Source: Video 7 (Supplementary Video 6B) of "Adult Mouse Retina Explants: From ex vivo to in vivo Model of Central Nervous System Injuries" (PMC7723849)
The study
The authors culture pieces of adult mouse retina, from which retinal ganglion cell axons grow out onto the dish, and use them to study axon growth, laser injury of single axons and organelle transport.

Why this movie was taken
It is the post-cut recording for mitochondria; a companion movie shows an intact axon. The axon is from a PTEN-deleted explant, after about 2 weeks in culture. MitoTracker Red (red) labels active mitochondria. Single panel, live spinning disk confocal, one image per second for 5 min after laser ablation; the printed clock runs 00:00 to 05:00. The arrow points toward the soma, so the left segment is proximal and the right one distal. The yellow outlines appear to trace the axon and the asterisk appears to mark the laser cut (neither is explained in the caption). Red spots also lie outside the outlines. Scale bar 10 µm.

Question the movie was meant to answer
How do mitochondria in an adult axon behave in the minutes after the axon is cut?

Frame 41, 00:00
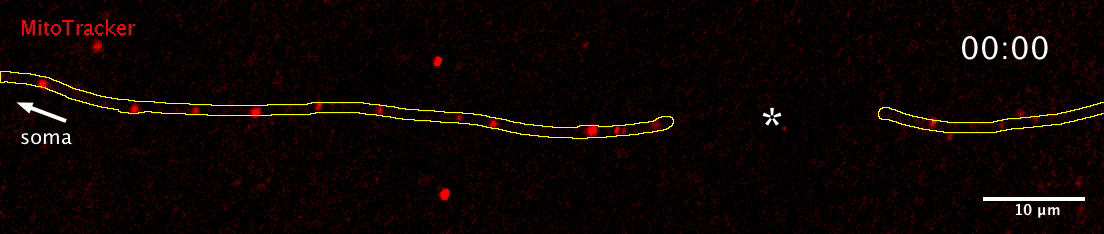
This is a single retinal ganglion cell axon that regrew from adult retina and has just been severed, leaving a proximal stump still joined to its soma and a distal piece cut off from it. PTEN deletion releases PI3K-Akt-mTOR signalling and is known to favour axon regrowth. In intact axons, kinesin-1 carries mitochondria outward along microtubules and dynein carries them back, while many stay docked, supplying ATP and buffering calcium. Cutting lets calcium flood in, which in other neurons can arrest transport through Miro, depolarise mitochondria and shorten them. The movie asks whether mitochondria keep moving, stall or lose potential on each side.

The companion recording appears to show this same axon before the cut: the chain of mitochondria and the spots beside it match. Against it, the cut axon has lost most of its diffuse shaft MitoTracker signal and the mitochondria within the gap. The ends are traced about 20 µm apart; the organelle nearest each end is either a recoiled survivor or a remnant. Farther back, mitochondria sit within about half a micrometre of their old sites. A long one near the stump tip, about 2.5 µm before, is now about 1 µm long and wider, as in injury rounding. Two mitochondria farther along the severed piece are at least twofold dimmer, while neighbouring off-axon spots are not. Dye loss is therefore likely, although a depth change could add to it. Motility cannot yet be judged.

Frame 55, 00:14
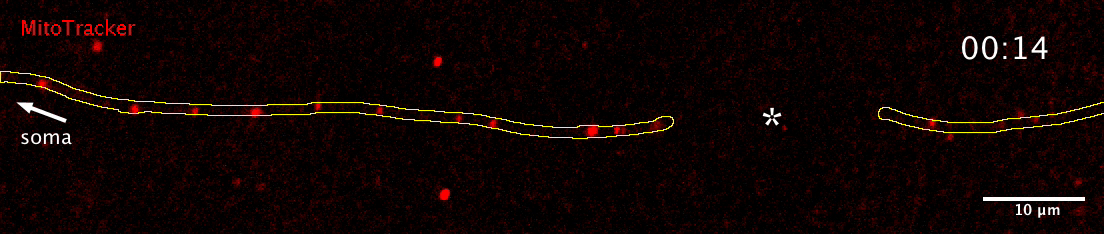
Mitochondria on both sides of the cut hold their places through these 14 seconds. In the proximal stump, the bright organelle near the tip and those spaced back toward the soma keep the same positions, and the faint distal ones flicker without travelling. In other axons, motor-driven mitochondria run at roughly 0.3-1 µm/s, so a sustained run would have covered several micrometres, and none is seen.

Calcium entering through the wound could have halted motors through Miro, but docking, for instance by syntaphilin, would look the same. Most mitochondria in mature axons are stationary anyway, so this short pause cannot be blamed on the cut.

MitoTracker signal shows no clear further loss, even near the proximal tip, so no wave of depolarisation is evident, although some MitoTracker dyes stay bound after potential falls. The unmoved mitochondria near the ends also argue against rapid ongoing retraction; the drawn outline alone cannot show this.

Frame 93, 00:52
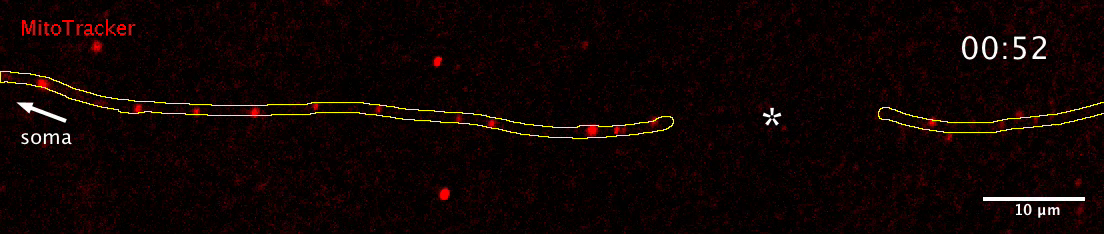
Mitochondria on both sides of the cut make no transport run for another 38 seconds, in which typical motor speeds would have carried an organelle more than 10 µm. Several in the stump do take small steps. One toward the soma end moves about 0.35 µm toward the cut, mostly within ten seconds, and its next neighbour follows by about 0.2 µm. A mitochondrion farther along the stump and the one nearest the cut tip each shift about 0.2 µm toward the soma. Spots outside the axon stay fixed, so these are real movements. Their opposite directions argue against the whole stump sliding, and suggest local slack or tugging in an injured cytoskeleton, or brief motor pulls on tethered organelles.

The longer pause makes a brief stop between runs less likely for the group, but cannot separate calcium-Miro arrest from ordinary docking.

Diffuse MitoTracker along the shaft strengthens at the soma end of the stump but not nearer the cut. Dye may be re-entering from the soma side as the axon recovers, though a local focus change could look the same. The bright mitochondrion near the tip and the few distal ones persist with their signal, so no collapse is spreading from the wound.

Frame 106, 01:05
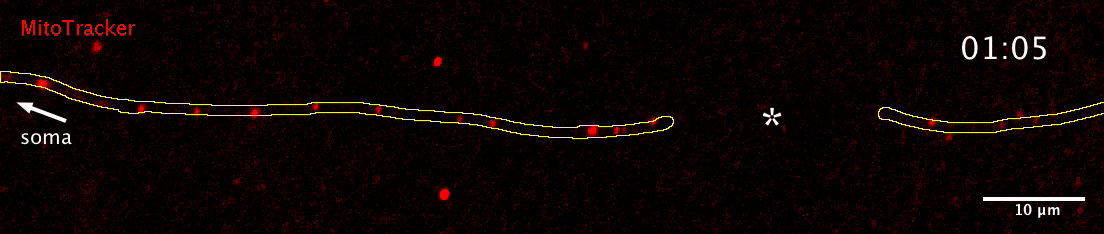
Nearly all mitochondria remain parked a minute after the cut. The bright organelle near the proximal tip, its neighbours and the faint distal ones keep their places within about 0.1 µm, so there is still no sign of a transport run or gross retraction. A few of the smaller stump mitochondria are a tenth or more weaker than at the start, too slight a change to call depolarisation yet.

The exception is the mitochondrion toward the soma end that shifted earlier. It advances about another 0.3 µm toward the cut, mostly within ten seconds, while its neighbours hardly move. The step is well above the 0.01-0.02 µm jitter of fixed spots outside the axon, and it adds to the first instead of reversing it. Random jiggling is therefore unlikely. Brief kinesin pulls on a tethered organelle, or slip of the local cytoskeleton, would fit. Even within the burst it moves only about 0.03 µm per second, roughly tenfold or more slower than typical motor runs, so it does not show that transport has resumed. Calcium-Miro arrest and ordinary docking remain indistinguishable.

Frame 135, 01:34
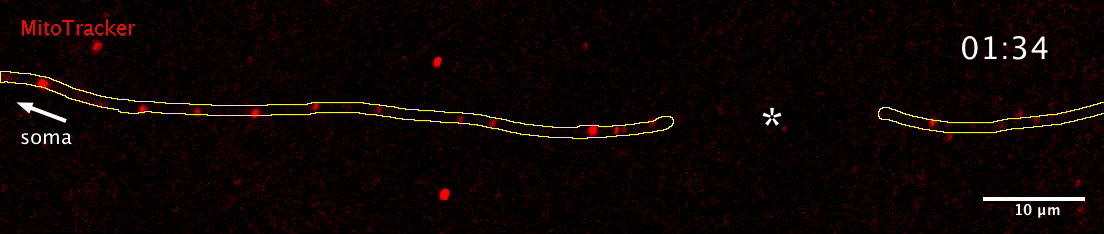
Mitochondria on both sides of the cut make no run for another 29 seconds, long enough for sustained motor transport to have covered roughly 9-29 µm. The proximal chain keeps its order and spacing, and the faint distal organelles flicker in place.

The mitochondrion toward the soma end gains about another 0.1 µm early on and then stops, holding its new place some 0.75 µm from where it began. Because it does not swing back, wobble about a fixed tether is a poor explanation; a pull that ended, or local cytoskeletal slip that stopped, fits better. The organelle nearest the cut tip edges about 0.1 µm toward the soma, perhaps slight slackening of the free end.

Several small stump mitochondria well back from the wound have faded to about four fifths of their starting MitoTracker signal, while the bright one near the tip and spots outside the axon hold theirs. The loss is therefore not a general dimming of the recording. It could be slow partial depolarisation or dye leaving the organelles, and it does not start at the cut. Neither end is swept back nor visibly recruits mitochondria.

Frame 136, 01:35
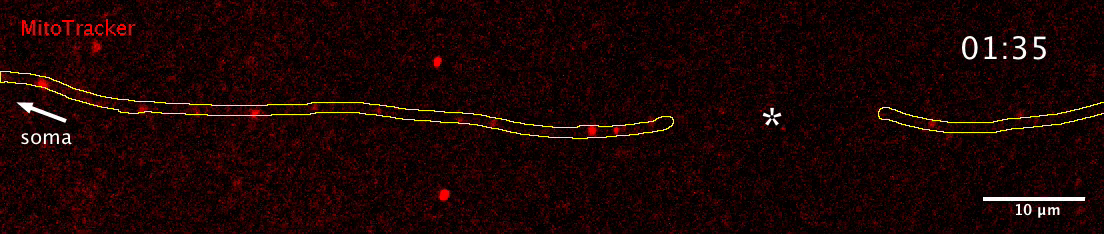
Mitochondria stay parked on both sides of the cut over this single second, so transport, retraction and recruitment to the wound look unchanged. Even a motor-driven organelle would cover only about 0.3-1 µm in this time, so the interval adds little about motility.

Many mitochondria look suddenly weaker, and the faint distal ones nearly sink into the noise, but this is probably not a loss of membrane potential. The dimming hits organelles near the soma end and in the severed distal piece within the same second, with no spread from the wound, and a faint spot outside the axon fades too. Background also rises across cell-free areas, which dye leaking from one thin axon could not explain. A brief focus or detection change fits better. The bright mitochondrion near the proximal tip still holds MitoTracker. Real depolarisation would have to persist once the background settles.

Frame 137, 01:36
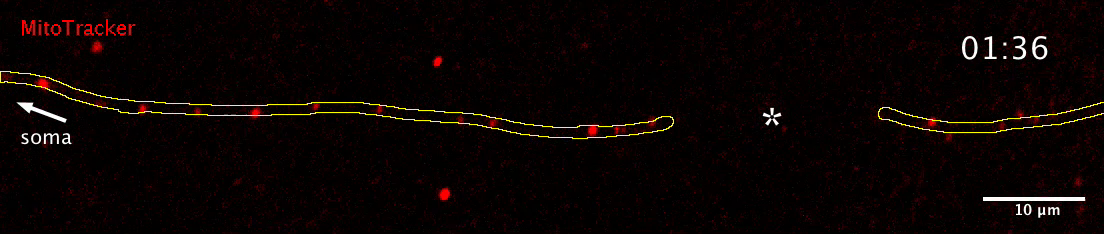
Mitochondria on both sides of the cut show their MitoTracker signal again within one second, in the places they held before, while the background across cell-free areas drops back. This is the test set in the last note, and it rules against a lasting loss of membrane potential. Organelles toward the soma, near the proximal tip and in the severed distal piece reappear together, so the dimming was almost certainly a one-frame detection or focus change. A real depolarisation and recovery this synchronous across two physically separated segments would be very unlikely.

The distal mitochondria still hold dye more than a minute and a half after losing contact with the soma, although retained dye alone does not prove full respiration. A small organelle just tipward of the bright one near the proximal end looks weaker now, but one frame cannot separate that from flicker. No transport run or retraction is visible, and one second is too short to test for resumed motility.

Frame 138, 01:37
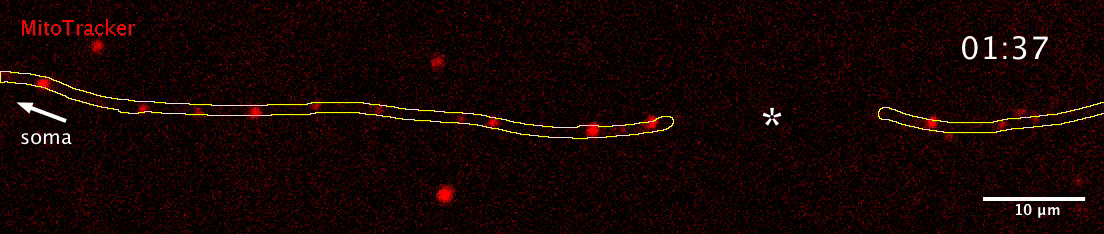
The mitochondrion nearest the cut proximal tip, until now almost too faint to judge, shows strong MitoTracker signal in this frame. It brightens where it already sat, within a few micrometres of the stump end, so it was not delivered there by transport.

A one-second surge in membrane potential is unlikely. The first mitochondrion in the severed distal piece brightens at the same moment, the bright proximal organelle looks broader, its small tipward neighbour weakens, and background rises across cell-free areas. A shift in focus, together with a detection change, probably accounts for this mixture. The last note's one-frame explanation was too narrow, since imaging conditions are still fluctuating.

The useful result is that an organelle very close to the wound still holds dye, so its earlier faintness and dimming probably reflected depth rather than depolarisation. This does not measure its current respiration. Other mitochondria keep their places, with no transport run or retraction visible.

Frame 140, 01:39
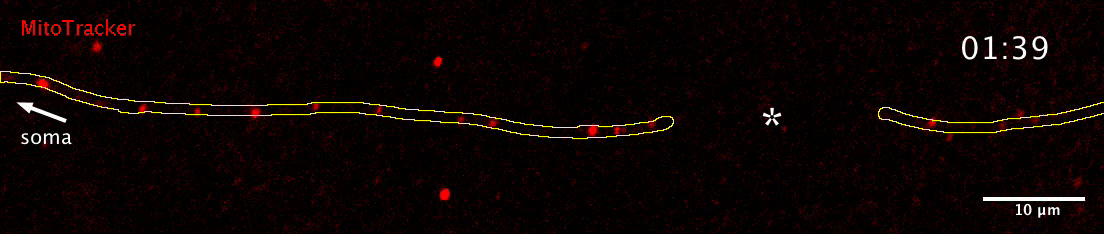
Mitochondria on both sides of the cut stay in place over these two seconds, and their changing appearance is better explained by depth than by physiology. The organelle nearest the proximal tip is still strong at 01:38, then falls back to a faint spot at 01:39 without moving. Meanwhile, the small mitochondrion just tipward of the bright one reappears where it sat before, so its earlier weakening was not a loss of potential.

The bright organelle narrows again as spots outside the axon also become compact. This argues against calcium-driven swelling, which would not be expected to reverse in step with structures outside the injured axon, and supports the focus shift proposed last time. The tip mitochondrion probably sits at a slightly different height from its neighbours, so its dimness here is no evidence of depolarisation. The distal mitochondria persist, with no transport run or retraction visible, though two seconds adds little about motility.

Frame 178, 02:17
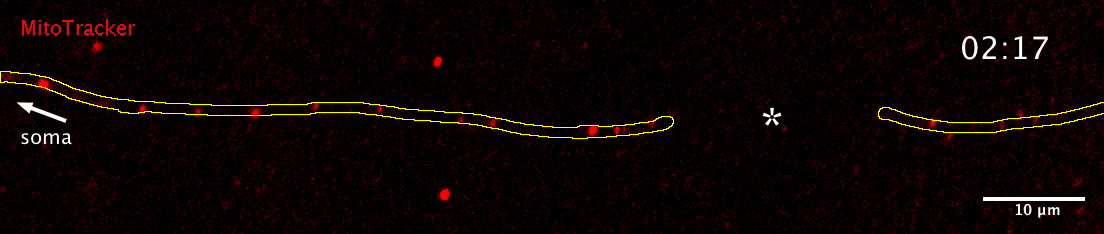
Mitochondria on both sides of the cut remain parked for another 38 seconds, enough time for a sustained motor run to cover roughly 11-38 µm. The proximal chain shifts by no more than about 0.1 µm, and the soma-end organelle that crept earlier stays at its advanced position, so its movement has paused without being undone.

Neither cut end gathers organelles, and no obvious newcomer joins the stump from the soma side. In the recording of this axon before the cut, the same mitochondria also made no runs over five minutes. The standstill therefore probably continues how they were already docked, and the cut need not have stopped them, although very dim moving mitochondria could escape detection.

Several small stump mitochondria continue to fade, by now roughly a sixth to a third below their starting MitoTracker signal. The severed distal mitochondria persist, the one nearest the cut with similar signal and a dimmer one slightly weaker. In other axons, Wallerian breakdown usually takes hours, but calcium-driven degeneration near a lesion can begin within minutes. Stable spacing gives no hint of it, though without a membrane marker early damage could be missed.

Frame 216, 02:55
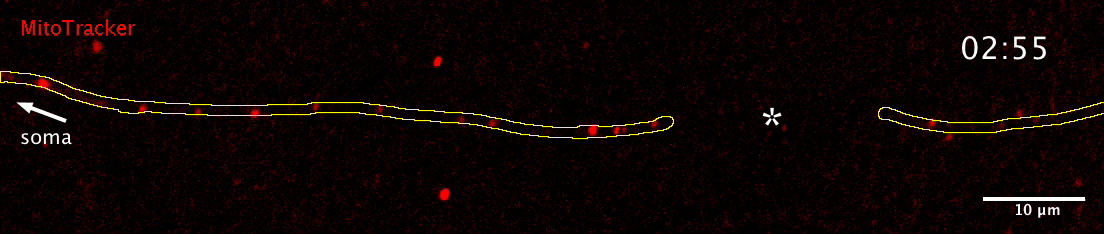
Mitochondria on both sides of the cut stay parked through another 38 seconds, so nearly three minutes after injury there is still no visible motor-driven run. In other neurons a cut membrane can reseal within minutes and calcium then falls, which could release a Miro-type arrest. A release might show little here, because the same mitochondria were already stationary before the cut.

No mitochondrion visibly splits, elongates or merges with a neighbour. Calcium uptake can drive Drp1-dependent shortening of axonal mitochondria after axotomy in other neurons (PMC8209475). The pre-cut recording shows some longer mitochondria in this axon, including one of about 2.5 µm at the site of the bright compact organelle near the tip. Rounding or fission therefore happened between the two recordings and was finished before this one began; nothing here separates Drp1 fission from swelling.

The faint organelle nearest the proximal tip drifts about 0.2 µm toward the cut while those behind it hold still, suggesting some play in the free end. The two spots at the edge of the distal outline lay beside the intact shaft before the cut, so they probably do not belong to the severed axon.

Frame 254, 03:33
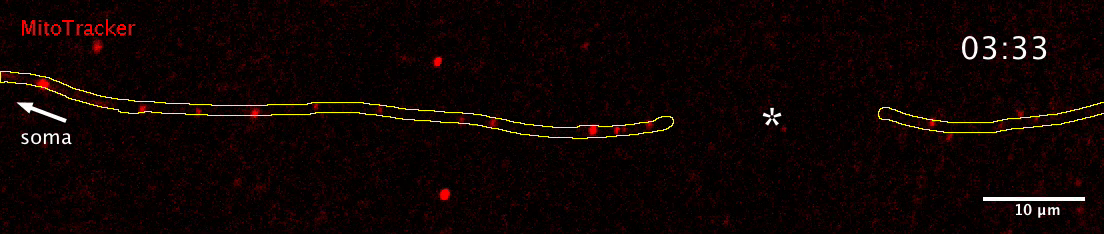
The mitochondrion nearest the cut tip makes the sharpest movement so far: at about 03:17 it jumps roughly 0.5 µm toward the soma within one to two seconds and stays there. The bright organelle and its small neighbours a few micrometres behind do not move, so this is neither drift of the field nor retraction of the whole stump. Its speed, about 0.25-0.5 µm per second, is in the range of dynein, and a brief retrograde pull would fit. Elastic release of damaged cytoskeleton at the free end would look the same. One short step does not amount to resumed transport, and the rest of the stump stays parked through these 38 seconds.

In the severed piece, two very dim spots inside the outline reappear at the same sites through the interval, along with the stronger one nearer the cut. The distal segment therefore probably holds at least three stationary mitochondria. The two dim ones occupy sites where brighter mitochondria sat before the cut, so they were probably anchored there already and have kept their spacing while losing dye. Meanwhile, several smaller stump mitochondria are now about a third weaker than at the start.

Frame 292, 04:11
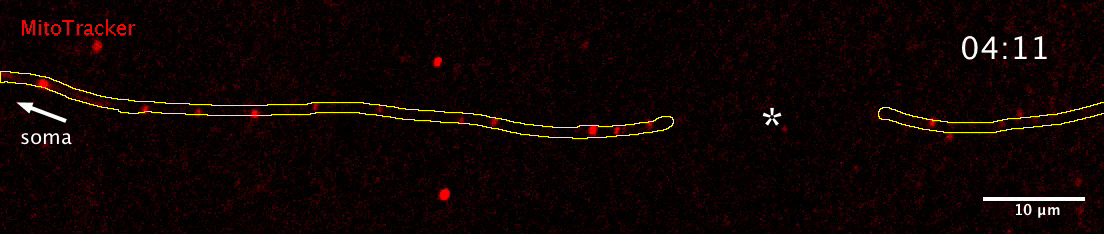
Most mitochondria on both sides of the cut stay parked past four minutes, but the one toward the soma end of the stump, the same organelle that crept earlier, advances about another 0.3 µm toward the cut. After more than two minutes at rest it steps around the middle of the interval and keeps its new place, while the bright organelle on its soma side and the next ones toward the cut hold theirs.

This later step in the same direction argues further against random wobble, and broad give in the axon is hard to invoke when neighbours do not follow. Brief kinesin pulls against a tether, or very local cytoskeletal slip, could explain it. The step is clear but far slower than a transport run. Before the cut the corresponding mitochondrion wandered by up to about 0.3 µm with little net movement, so a sustained advance is new since then, although one organelle cannot show that injury caused it.

The tip mitochondrion keeps the position it jumped to, and the dim distal group persists in place. The severed piece still shows no early organelle loss, and neither end visibly retracts or gathers mitochondria.

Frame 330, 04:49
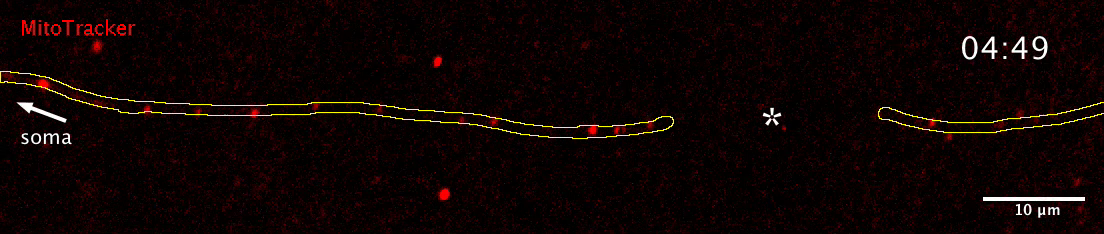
Mitochondria on both sides of the cut are still parked as the recording nears five minutes, so no sustained transport run resumes. The organelle toward the soma end of the stump gains another 0.2 µm toward the cut while its nearest neighbours hold their places. Its steps now total about 1.2 µm, an average of about 4 nanometres per second, delivered in short bursts with long rests. A tethered organelle pulled intermittently by motors would fit better than bulk cytoskeletal drift, which should carry the neighbours too, but local cytoskeletal slip remains possible.

The small mitochondrion just tipward of the bright one dims only briefly, and over time holds most of its signal. Several farther back do not: they are now roughly a third to nearly half below their starting MitoTracker. Steady signal in the depth-sensitive organelles near the tip argues against focus drift, so gradual dye loss, possibly with partial depolarisation, is more likely. In the severed piece, the two dim spots inside the outline stay put, supporting at least three stationary mitochondria there. This axon's mitochondria made no runs before the cut either, so injury need not be the cause of the standstill.

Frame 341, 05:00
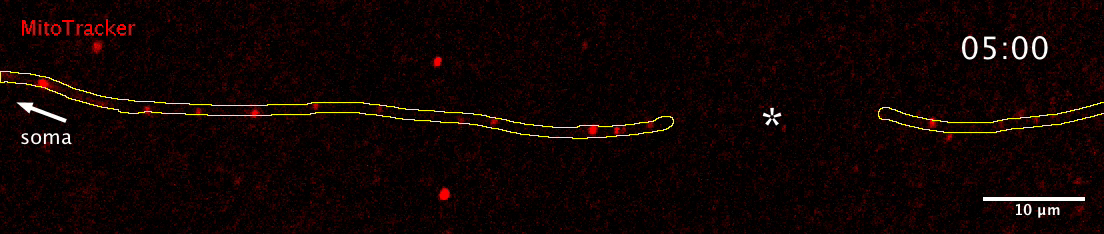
Mitochondria on both sides of the cut end the recording where they were parked. A sustained motor run would have covered about 3-11 µm in these last 11 seconds, yet the proximal chain keeps its spacing. The creeping organelle toward the soma end makes no clear further step, so its motion remains slow and intermittent.

The small mitochondrion just tipward of the bright one is clear again in the same place, supporting the reading that its brief dimming was not depolarisation. Six other small stump mitochondria end a third to a half weaker than they began, and one distal organelle is similarly reduced, whereas the bright mitochondrion, the tip organelle and spots outside the axon end little changed. Dye is thus retained unevenly, with the losses not concentrated at the wound.

Over five minutes, then, both segments are nearly at a standstill, apart from one creeping organelle, one short jump at the tip and a few small shifts, and neither end gathers mitochondria. The same axon's mitochondria were already stationary before the cut, so prior docking is the simplest explanation; extra calcium-Miro arrest or damaged tracks would be invisible without earlier traffic to stop. A reversible potential reporter or a calcium reporter would test what the fading means.

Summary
Mitochondria in an axon are carried along microtubules, outward by kinesin-1 and back by dynein, or stay docked to supply ATP and buffer calcium. Cutting is known to let calcium in, which can halt motors, depolarise mitochondria and shorten them.

Here a regrown adult retinal ganglion cell axon, already severed at 00:00, had traced ends about 20 µm apart. Its stump held about a dozen compact mitochondria; the distal piece probably held at least three. Nearly all stayed parked to 05:00, without long runs, visible fission or gathering at the wound.

One soma-end mitochondrion advanced about 1.2 µm toward the cut in bursts. The one nearest the tip jumped about 0.5 µm toward the soma at 03:17. Several small stump mitochondria faded by a third to a half.

Synchronous dimming at 01:35 reversed at 01:36, and the tip mitochondrion brightened in place at 01:37; focus or detection changes best explain both.

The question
In the minutes after the cut, mitochondria on both sides stand almost still, and most keep detectable but unevenly declining MitoTracker signal. The 00:00, 01:34, 03:33 and 05:00 frames show this.

The companion intact movie appears to show the same axon, with matching mitochondria and off-axon spots. There too, none ran in five minutes. The movie therefore gives no evidence that injury stopped traffic; these mitochondria were probably docked beforehand. The clearer effects of the cut arose before 00:00: most diffuse shaft dye was lost, a long mitochondrion near the tip became compact and wider, and distal mitochondria dimmed. The time between recordings is unknown, this is one axon, and MitoTracker does not measure respiration.

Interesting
First, one stump mitochondrion creeps toward the cut at about 4 nm/s on average while most neighbours shift 0.3 µm or less; before the cut it wandered with little net movement. It could be pulled intermittently by kinesin against a tether, or local cytoskeleton could slip. The tip organelle's sudden step toward the soma could be a dynein pull or elastic release. I am sure of the displacements, unsure of the causes. Tracking with a microtubule or axon marker, with and without syntaphilin, would test this.

Second, six small stump mitochondria, 17-53 µm back from the tip, fade by 35-50%. Spots outside the axon, and the depth-sensitive organelles near the tip, change far less, so bleaching and focus drift are unlikely to explain it all; saturation could hide losses in the brightest. Gradual depolarisation or dye loss is plausible, with moderate confidence. Meanwhile, diffuse signal at the soma end roughly doubles. MitoTracker Red can also collect outside mitochondria where there is membrane potential (PMC10917768), so this may reflect recovery from the soma side, but local focus is an alternative. TMRM with a potential-independent marker, and z-stacks, would test both.

Third, rounding was complete by 00:00 yet several rounded mitochondria near the wound kept dye for five minutes. Other neurons shorten their mitochondria after axotomy through Drp1 and the calcium uniporter (PMC8209475). Whether that, swelling or both acted here is unknown; imaging through the cut with calcium and resealing reporters, and PTEN-intact axons, would tell.

